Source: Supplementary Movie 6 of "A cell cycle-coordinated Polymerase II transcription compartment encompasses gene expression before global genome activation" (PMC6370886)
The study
The authors image transcription of native genes in living early zebrafish embryos, around the time the embryo's own genome becomes active, and ask how it relates to the cell cycle and to the organisation of the nucleus. They inject fluorescently tagged antisense morpholinos that bind newly made RNA, so no transgene is needed.

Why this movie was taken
It is part of a test of whether chromosome copy number matters. The embryo was made tetraploid by a brief heat shock (42 °C, 2 min) that blocks centrosome separation in the first cell division. It was injected at the single-cell stage with morpholinos against miR430 primary transcripts (green; signal builds up where the tagged morpholinos gather on the RNA). Only the green channel is shown, with no separate nuclear marker. Single panel, Zeiss 880 confocal in Fast Airyscan mode, from the 256-cell stage, one frame about every 43 s; the printed clock runs from 0 to about 1 h 10 min. Scale bar 20 µm. Whether frames are projections is not stated.

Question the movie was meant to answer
In a tetraploid embryo, when and where does miR430 signal appear, and how many sites are there per nucleus?

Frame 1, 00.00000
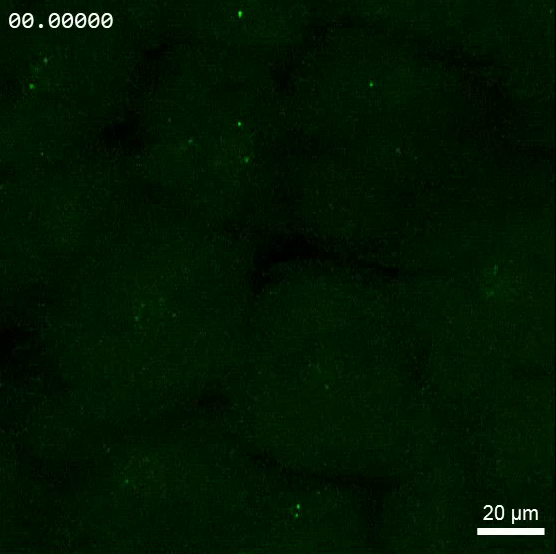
These are blastomeres of an early zebrafish embryo, large cells that cleave rapidly, with cycles of roughly 15 to 20 minutes and almost no gap phases, running mainly on maternal RNA and protein. miR430, a repetitive gene cluster on chromosome 4, is among the first genes the embryo transcribes, and its microRNAs later help clear maternal messages. Tagged morpholinos fill the cells and become visible as foci where many bind nascent miR430 transcripts, so a focus reports RNA accumulated at or near the gene. Because mitosis normally halts transcription, foci should come and go with each cycle. Diploid nuclei typically show two; if every chromosome copy can fire, tetraploid nuclei could show up to four, or fewer if homologous sites cluster or some stay silent.

At the start, miR430 signal is sparse. Free morpholino gives the cytoplasm a weak haze, with darker clefts between blastomeres, and only scattered puncta stand out. Some are paired, a few micrometres to about 10 µm apart; elsewhere, faint specks gather in patches about nuclear in size. These may be early or fading transcription sites, but small morpholino aggregates could look similar. Without a nuclear marker, neither cell-cycle phase nor sites per nucleus can be settled yet; foci that grow and vanish together within a cell would support transcription.

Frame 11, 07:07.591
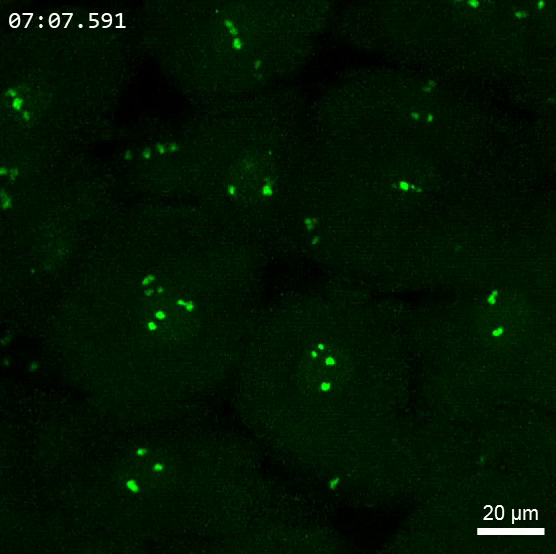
The blastomeres have switched on miR430 together, as expected if they entered interphase in near synchrony. By about 1.5 min, dim foci mark most of the nuclear regions now active; they then enlarge and brighten steadily through 7 min. Transcripts are probably accumulating at the gene clusters faster than they leave. Some groups become visible only near 5 min, through later activation or movement into focus. A faint halo around several groups probably outlines the nucleus.

One nucleus near the centre holds four foci, two large and two small, and another group forms a row of four, consistent with four active chromosome copies. Other groups show two or three: in the upper-left nucleus, four separate foci crowd into a brighter cluster, so neighbouring sites can merge optically or physically. A group of about seven may be two adjacent nuclei or split sites. The first frame's speckled patches were early transcription sites, whereas some isolated sharp puncta never grew and are probably aggregates.

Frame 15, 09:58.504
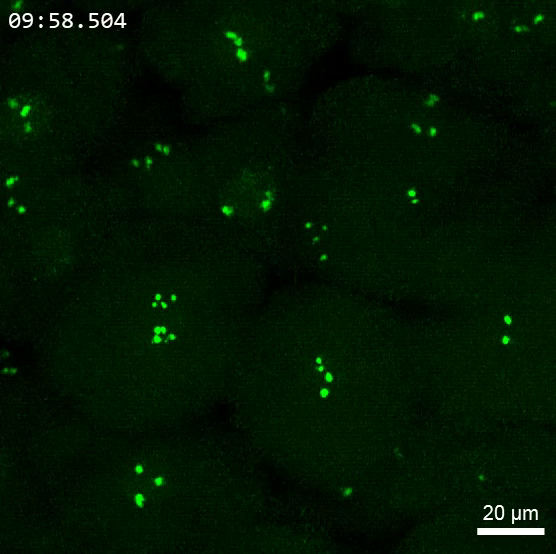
Several nuclei are probably leaving interphase: their miR430 foci become compact and draw together while the nuclear halo disappears. Chromosome condensation would pull the gene clusters inward, and envelope breakdown would let free nuclear morpholino mix into the cytoplasm. The right-hand nucleus goes first, losing its halo by about 8 min as its two foci close from about 11 to 6 µm. The central nucleus keeps its halo until about 9:15, then loses it as its four foci fall into a short row. Nuclei toward the upper left still have haloes, so the cells are not perfectly synchronous. The foci remain bright, so transcripts have not yet left the chromosomes, even if synthesis is already stopping.

Compaction also clarifies the counts. The group of about seven resolves into two sets of four, favouring two closely placed tetraploid nuclei, although one nucleus with eight copies is possible. A smaller neighbouring group also separates into four. Nuclei showing two or three foci may hold merged, silent or out-of-focus copies.

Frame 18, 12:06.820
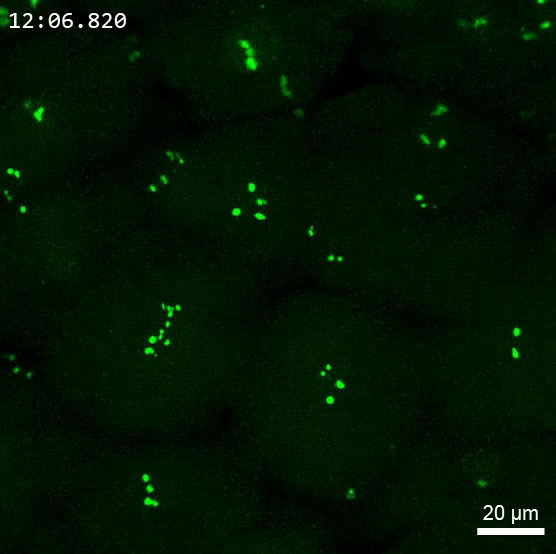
The wave of mitotic entry is spreading, and the miR430 RNA of several cells is pulled into compact groups, as expected while chromosomes condense. The nucleus above the centre keeps a full halo until 10:41; it dims at 11:24 and is gone by 12:06, while its ragged clusters condense into four compact foci, a clear four-copy count. The upper-left nucleus follows, its foci collapsing into a clump as its halo fades by 12:06. In the lower-left cell, three foci become a short row with a double at one end, which could be loci gathering on a metaphase plate, though no spindle or chromosome is labelled.

The two sets of four merge into one row about 16 µm long, with ten or so smaller foci. Since they lie within one blastomere, they are probably one binucleate or higher-ploidy cell, rather than separate tetraploid cells. The extra foci are more likely RNA fragments than resolved sister chromatids: in a histone-labelled diploid embryo from the same study, foci sit on the chromatin until it condenses, then increasingly lie beside it.

The right-hand pair stays bright and about 6 µm apart some 4 min after halo loss, so accumulated RNA outlasts apparent envelope breakdown. No clear anaphase separation is visible.

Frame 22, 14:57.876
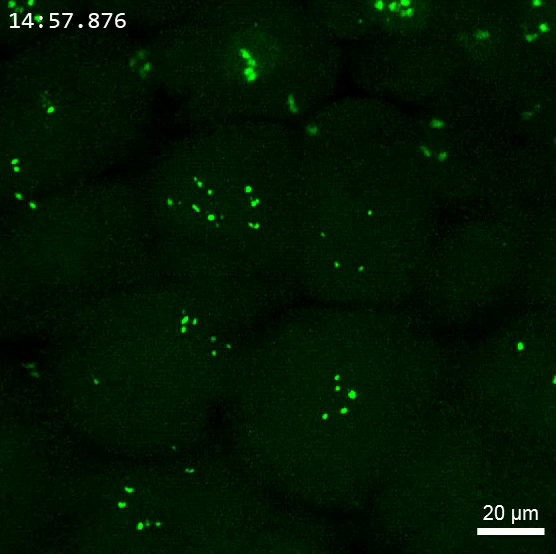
Mitosis now appears to be breaking up the accumulated miR430 RNA: the condensed foci shrink, split and scatter, and no halo has reappeared to mark new nuclei. In the central cell, the lowest of four foci becomes a doublet by 14:15, then two dots about 6 µm apart. In the upper-left row of four, several foci double by 12:49. The right-hand pair separates from about 6 to 14 µm after 12:49, and the ten-dot row loosens and ends as two smaller clusters roughly 11 µm apart.

Most foci spread unevenly rather than into mirrored sets, and one right of centre shifts several micrometres between consecutive frames and dims. RNA clumps detaching from chromosomes and drifting or breaking down in the cytoplasm explain this best; in a histone-labelled diploid embryo from the same study, many mitotic foci likewise lie beside the condensed chromosomes before they fade. Separation of sister loci could still produce some doublets, but chromosomes are unlabelled, so these pieces no longer count gene copies or mark anaphase.

The cell at the top keeps its halo and large foci throughout and is probably still in interphase, so fading elsewhere is not simply bleaching.

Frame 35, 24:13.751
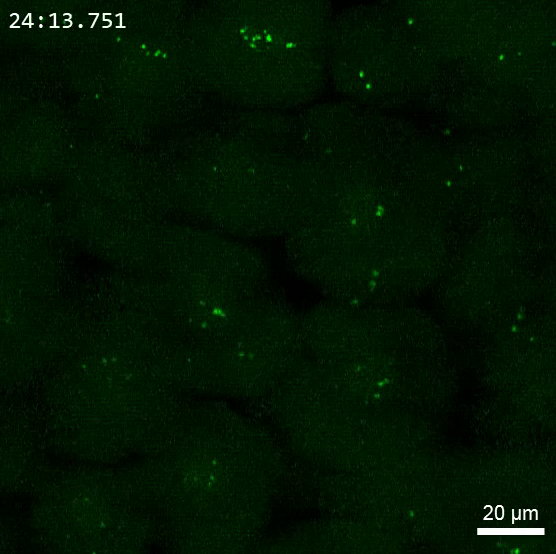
Many cells have finished clearing the last cycle's miR430 RNA and are starting the gene again in newly formed nuclei. The mitotic pieces drift apart and fade gradually, reaching a low at about 21 to 22 min, which supports cytoplasmic dispersal and breakdown. By 22:48, faint specks appear within new haloes in the lower and right-of-centre cells, then sharpen by 24:13. This is about 21 min after the first activation, so transcription follows the cell cycle.

Some new groups lie roughly 15 to 20 µm apart in pairs and are probably sister nuclei. Most show two to four foci, but these are early minimum counts, and near the lower right some may be old remnants.

The top cell lags by over 10 min: it keeps its halo and large foci through 21:22, loses the halo by 22:48, and by 24:13 its RNA splits into about ten dots. The same sequence at a later time argues for local cell-cycle control rather than a shared imaging change.

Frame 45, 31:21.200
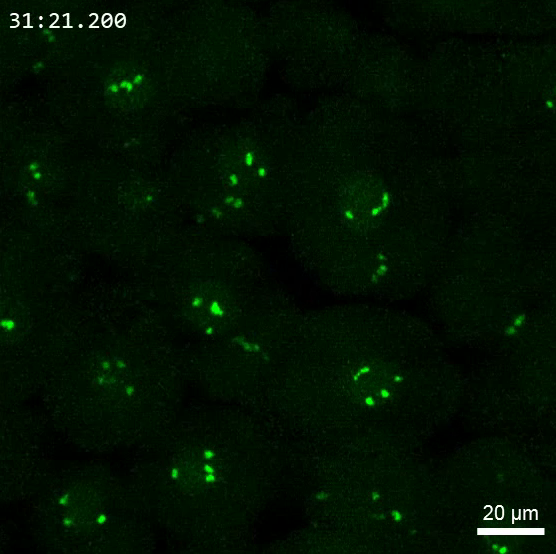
Most nuclei are now in the second interphase and building up miR430 RNA at fixed sites. Most sites are visible by 25:39 and then mainly enlarge and brighten in place, while a nucleus above the centre lags, with only faint specks at 25:39 and three clear foci by 27:04. The haloes persist and foci stay spread out, so there is no sign yet of mitotic entry.

The lowest central nucleus and the one to its upper right each show four separable sites, supporting activity at all four copies. Many foci lie near the halo's edge; one stretches into an arc, perhaps as RNA spreads or the repetitive cluster extends. Nuclei with three foci, one large or elongated, may contain merged copies. Several apparent sisters differ in brightness, probably because one lies out of focus.

The late top cell's fragments spread into a line by 27:47 and are down to a couple of faint specks by 29:12, again consistent with mitotic clearance. Its daughters show no clear new foci yet.

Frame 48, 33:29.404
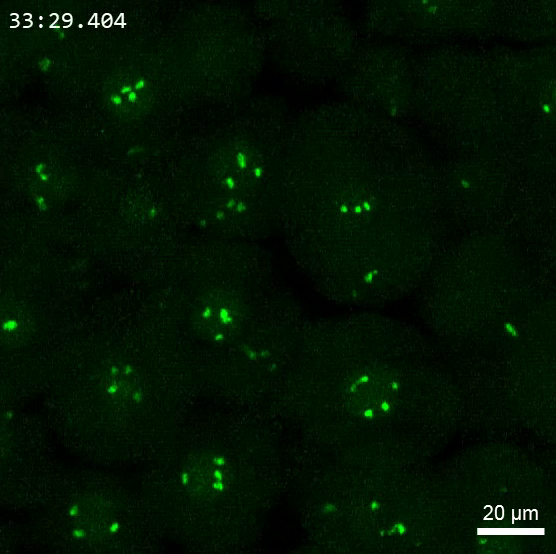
The second wave of mitotic entry is beginning, led by the nucleus right of centre. Its miR430 arc has shortened by 32:03, its halo fades at 32:46, and by 33:29 its three foci form a row about 7 µm long, down from roughly 11 µm. Chromosome condensation and envelope breakdown best explain this, as in the previous cycle. The arc now reads as two foci, so it probably held neighbouring or extended gene clusters that compacted together. Its probable sister below also draws into a tight clump, and the far-right group shortens to a rod, so counts there are less reliable.

Most other nuclei keep their haloes and widely spaced foci, consistent with continued interphase. The upper-left nucleus now resolves four foci from what looked like a row, supporting four active copies; rotation or chromatin movement probably separated them. Faint new specks toward the upper right could mark late-cycling cells restarting miR430, or sites entering focus.

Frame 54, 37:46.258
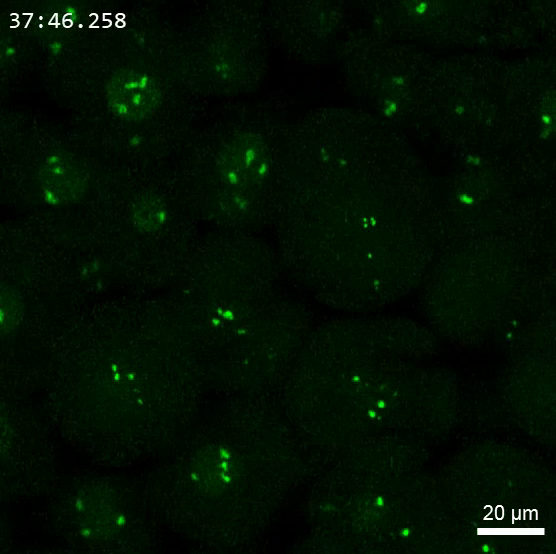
Mitotic entry has spread to three more nuclei, while the leading cell is already breaking up its miR430 RNA. In that cell, right of centre, the row is tightest at 34:12, splits from 34:55 and ends as two small pairs about 2 µm apart. Separating sister loci could produce these pairs, but loose, fragmenting RNA is at least as likely. Its probable sister's clump and the far-right rod also break into small dots.

The central and lower-left nuclei lose their haloes by about 36:20 and the lower-right one by 37:03. Their foci first draw closer; the lower-left cell briefly forms a row before its foci shrink and spread. In the lower-right cell, the arc-shaped site has gathered into one compact focus, and faint specks scatter around three surviving foci, so RNA clears unevenly.

The upper-left and lowest central nuclei keep their haloes and four foci, consistent with continued interphase. Toward the upper right, the faint specks have grown into bright foci, supporting late-cycling cells restarting miR430, although movement into focus may contribute.

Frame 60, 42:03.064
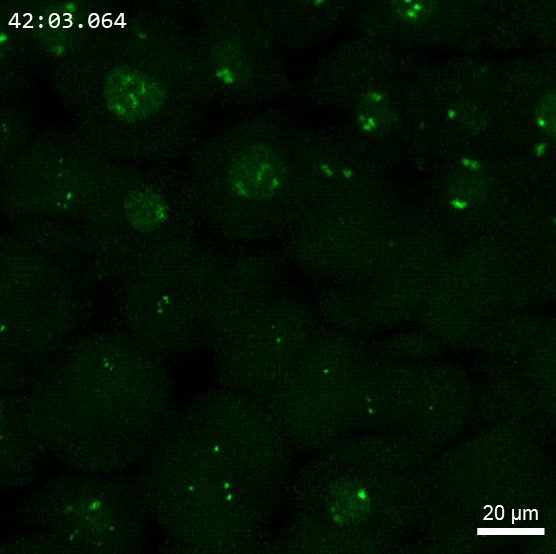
The second mitotic wave has spread to the lowest central nucleus: its halo dims at 37:46 and is gone by 38:29. Its four miR430 foci stay compact at first, then shrink and spread apart as small dots, repeating the earlier sequence with up to four still countable. The left-hand nucleus follows by about 41:20. In the central cell, the RNA separates into two sets moving apart, four or so dots on one side and one or two on the other. This unequal split fits drift of loose RNA better than anaphase. The leading cell's dots are almost gone by 42:03, about 9 min after it lost its halo.

The upper-left and upper-central nuclei do something new: their haloes strengthen while the discrete foci dim and break into strands and specks inside them. In the upper-left nucleus, signal in the foci roughly halves from 37:46 to 42:03 while the rest of the nucleus gains about 30%, so RNA is probably spreading from the loci through an intact nucleus; focus drift alone would not brighten the rest. Unbound morpholino entering the nucleus could contribute. Copies can no longer be counted there.

Toward the upper right, late-cycling nuclei show clearer haloes and brighter, larger foci, supporting ongoing transcription.

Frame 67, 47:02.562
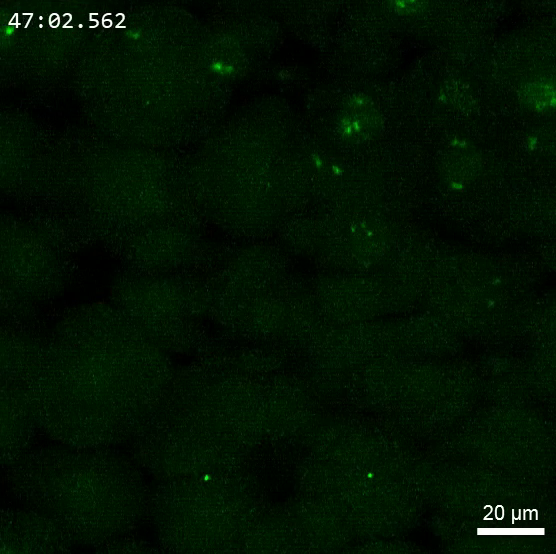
The second cycle's miR430 RNA is nearly cleared from most cells, and a third round of transcription is starting right of centre. There, three small foci emerge within a faint new halo at 46:19 and sharpen by 47:02, about 23 min after the second-cycle restart. Two faint specks farther right may be another restart.

The upper-left and upper-central nuclei now read as late interphase passing into mitosis: their strand-filled haloes fade over about 43:30 to 46:20, leaving specks that soon vanish. This supports RNA dispersing inside the nucleus before envelope breakdown, unlike the cells that carried compact foci into mitosis. The lower-right nucleus loses its halo by 46:19, leaving a persistent dot. The matching bright dot to its left brightens as neighbouring fragments fade, so it may be an aggregate or RNA entering focus.

Late-cycling nuclei toward the upper right keep their haloes. One pairs a doublet with an elongated focus at opposite edges, compatible with four copies, but these foci now dim. The far-right nucleus becomes more diffusely bright, probably through similar RNA spreading.

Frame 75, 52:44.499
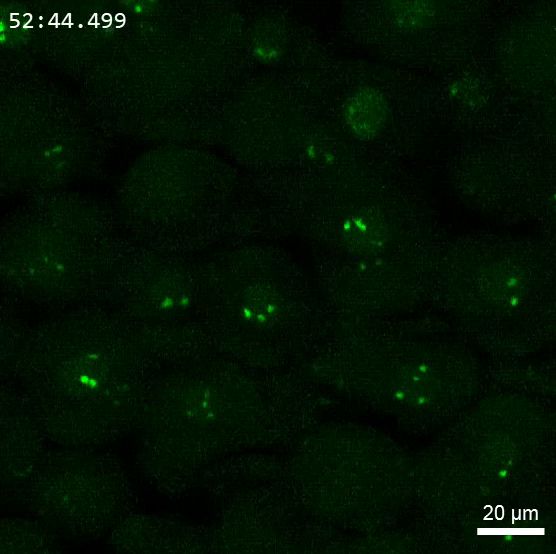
Most cells that divided in the second wave have now re-formed nuclei and restarted miR430, but staggered over about 5 min. The lower-left nucleus shows a speck at 47:45 and two to three clear foci by 49:10; the central nucleus follows at about 49:53 to 50:36, the lower-right one at 49:53, the lower-central one with specks at about 50:36 to 51:19, and the left-hand one only at about 52:00. Within each nucleus the foci brighten in place over 2 to 3 min, as expected if RNA accumulates at its gene. The lower-right nucleus resolves four sites, and the lower-central one four fainter specks, again matching four active copies; others show two or three, possibly merged, out of focus or not yet active.

Late-cycling nuclei toward the upper right are finishing their cycle. In one, the foci dissolve into a bright, nucleus-filling signal, supporting RNA release into an intact nucleus; the one with sites at opposite edges loses foci and halo by about 52:00, probably entering mitosis.

The two bright lower dots also go: one slips to the edge of its cell and is lost by 49:10, and the other dims and vanishes by about 52:00. Mitotic remnants would behave this way, although focus drift remains possible, especially for the first.

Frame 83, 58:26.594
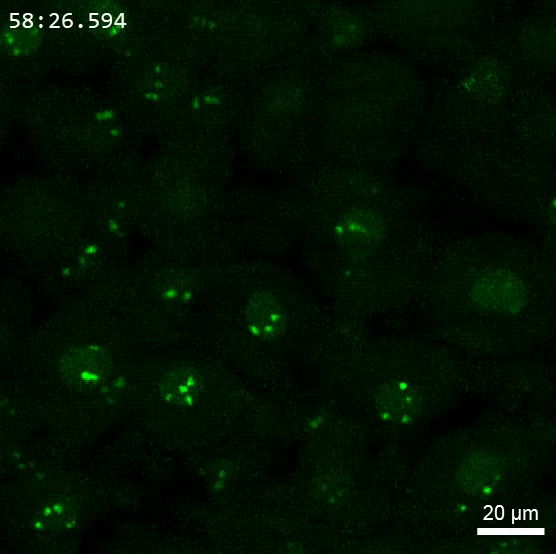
Most restarted nuclei are now in mid-interphase of their third cycle, building up miR430 RNA at fixed sites while their haloes strengthen. In the lower-central nucleus, faint specks brighten into four clear foci by about 53:27 to 54:10, and two of them then nearly merge as they enlarge. The bottom-left nucleus goes from faint specks at 53:27 to four clear foci by 54:52, and the lower-right nucleus keeps its four. Three more nuclei showing four sites support activity at all four copies, although the central and lower-left nuclei still show only about three resolvable foci.

The right-hand nucleus is already further on: its two foci fade from about 54:52, and by 57:43 signal fills an enlarged halo. As the foci dwindle, the rest of the nucleus brightens by about 40% and the whole does not lose signal, so RNA release into an intact nucleus fits better than loss of the loci from focus, although free morpholino may also be entering. The late nucleus already filled with dispersed RNA dims from 56:18 and is gone by 57:01, probably at envelope breakdown.

New groups in the upper left appear abruptly as neighbouring cells shift several micrometres, so they may have moved into view rather than just started transcription.

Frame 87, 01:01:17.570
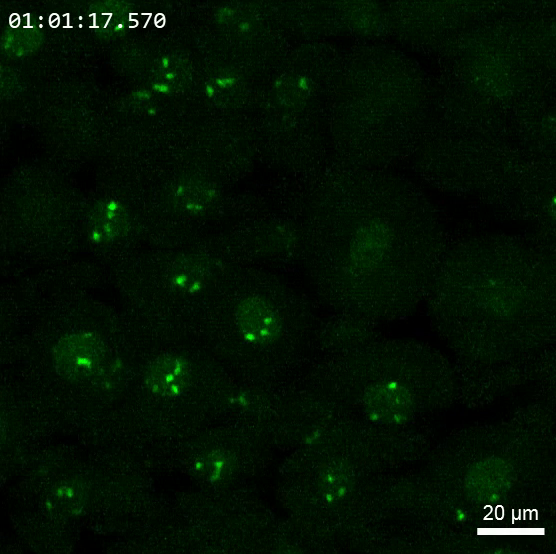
The cells toward the right are ending their cycle while others are still starting miR430, so the embryo now spans the whole sequence. The nucleus right of centre, whose foci were already dimming, loses them between 59:09 and 59:52 but keeps a diffusely filled halo. RNA may be leaving its gene inside an intact nucleus, but the halo gains little as the foci go and a second halo merges into view beneath it, so decay or loss from focus could account for much of this. The right-hand nucleus, already filled with dispersed RNA, spreads and dims until it is almost gone by 1:01:17, probably as its envelope breaks down. The lower-right nucleus may be next, as its edge focus weakens while its halo persists.

Meanwhile, a nucleus upper-left of the central one starts from a faint, empty halo: specks appear at 59:52 and resolve into about four foci by 1:01:17, probably all four copies switching on. Two nuclei along the bottom also build clear foci, with about three resolvable.

At left, the long row proves to be two groups. One fades from view and the other shows four foci, though cell movement through focus probably contributes.

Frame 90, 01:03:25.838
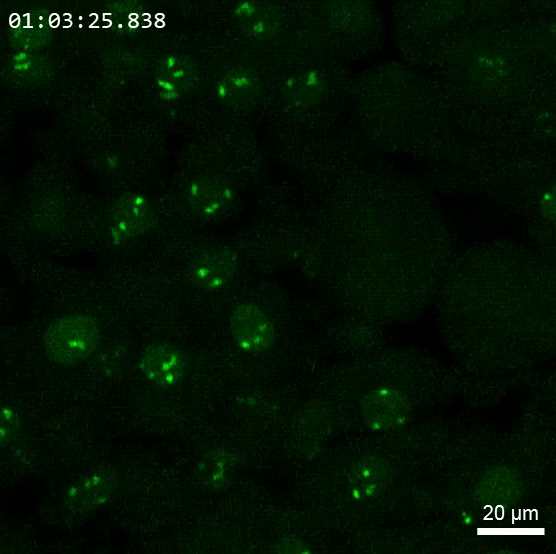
The two leading cells on the right have now lost their nuclear miR430 signal and are probably in mitosis. The nucleus right of centre shrinks to a faint patch by 1:02:00 and is gone by 1:02:43, while its right-hand neighbour fades over the same time. Neither gathers compact foci first, so cells that release RNA from the gene before envelope breakdown carry little visible RNA at the loci into division. The lower-right nucleus loses its edge focus but keeps a dimming, evenly filled halo, and may follow. The left-hand nucleus may be starting this release: its upper-edge signal disappears and its halo becomes more uniform around one elongated focus.

Elsewhere, younger nuclei keep accumulating RNA. The nucleus upper-left of the central one holds two side foci and a close pair, and the bottom-left nucleus also resolves four sites, supporting activity at all four copies. Its left neighbour shows three foci inside its halo and a fourth slipping to the edge, which may belong to another nucleus. Toward the upper right, new specks appear in a faint halo by 1:03:25, probably a late-cycling cell restarting miR430.

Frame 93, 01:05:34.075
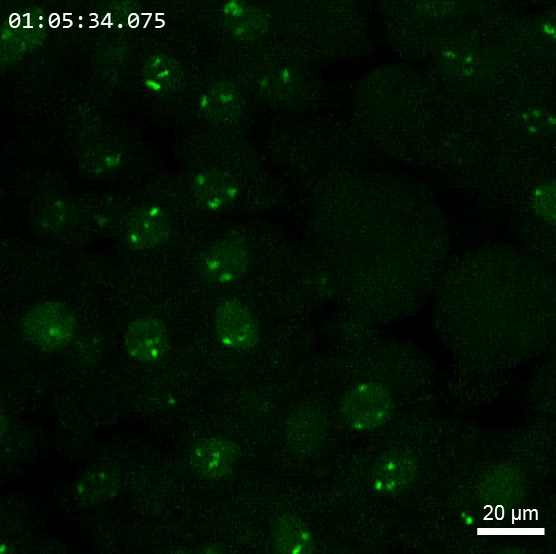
More cells are reaching the stage where miR430 RNA appears to leave its gene inside an intact nucleus. In the left-hand nucleus, the last elongated focus shrinks and dims within a persistent, even halo that brightens slightly, supporting the release suggested earlier. The central nucleus follows: its foci lose about half their signal and fade unevenly, leaving one bright site and two dimmer ones, so individual copies probably lose RNA at different rates, although focus drift may contribute. The nucleus between them still resolves about four foci, two of them dimmer. The lower-right nucleus with dispersed RNA keeps dimming, while the two leading cells remain without nuclear signal, consistent with mitosis.

Late-cycling cells toward the upper right are switching miR430 on. The faint specks there sharpen into three or four foci, and a neighbouring group near the right edge grows from two dim specks to about four foci, again compatible with all four copies firing.

The nucleus left of the four-site one holds three foci, because the one at its edge drifts outside the halo and fades.

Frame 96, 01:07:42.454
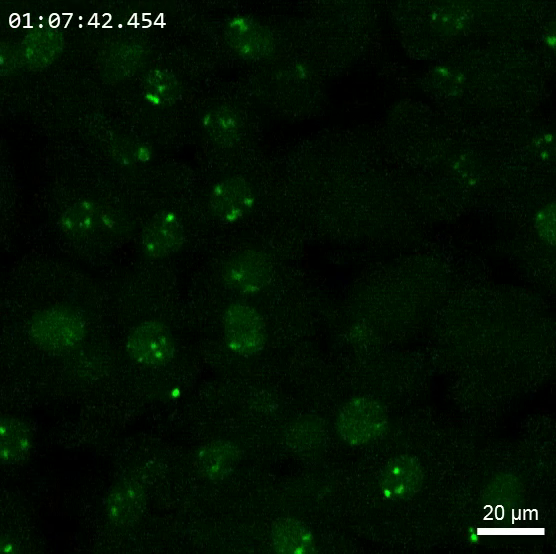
More nuclei are emptying miR430 RNA from the gene into the nucleoplasm, while others are only beginning a cycle. The left-hand nucleus has lost its last discrete focus by about 1:06:59 but keeps an even, filled halo, completing the release suggested earlier. The central nucleus retains mainly one dim edge site. The large lower nucleus to its right follows: its rim foci fade while the rest of the nucleus brightens by about a quarter, as expected if the RNA spreads rather than leaves the focal plane. The nucleus between the left-hand and central ones still resolves three or four foci.

At left, a group sharpens into four foci within a faint halo, again fitting four active copies, though movement into focus may contribute. Toward the right, about four specks emerge and sharpen, probably a restart. A fainter cluster of four or five specks near the centre, present for several minutes, is sharpest at 1:06:17 and gone by 1:06:59; so abrupt a loss is probably movement out of focus. The brightening lone dot below the left-hand nuclei lacks a halo and should not count as a gene copy.

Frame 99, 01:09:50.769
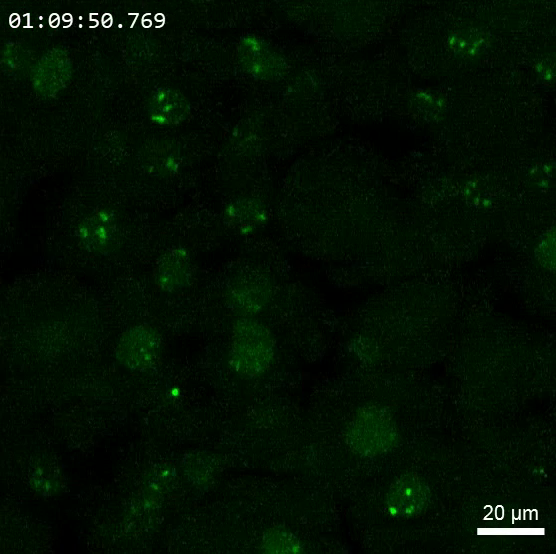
The dispersed-RNA nuclei are now reaching mitosis, while younger nuclei show how four miR430 copies can read as three. The left-hand nucleus, evenly filled since about 1:07, dims from 1:08:25 and is gone by 1:09:50, as expected if its envelope breaks down and frees the RNA. The lower-right nucleus with dispersed RNA vanishes similarly. The large lower nucleus and the central nucleus lose their last clear foci but keep haloes, and the nucleus between the left-hand and central ones is now dimming to faint dots.

In the four-focus group at left, one site closes on its neighbour from about 6 to 3 µm by 1:09:07, then merges, through chromatin movement or nuclear rotation. The four-site nucleus likewise ends with three foci as its close pair becomes one. Three foci are therefore compatible with four active copies.

Toward the right, the restarting nucleus brightens to about four foci, supporting renewed transcription.

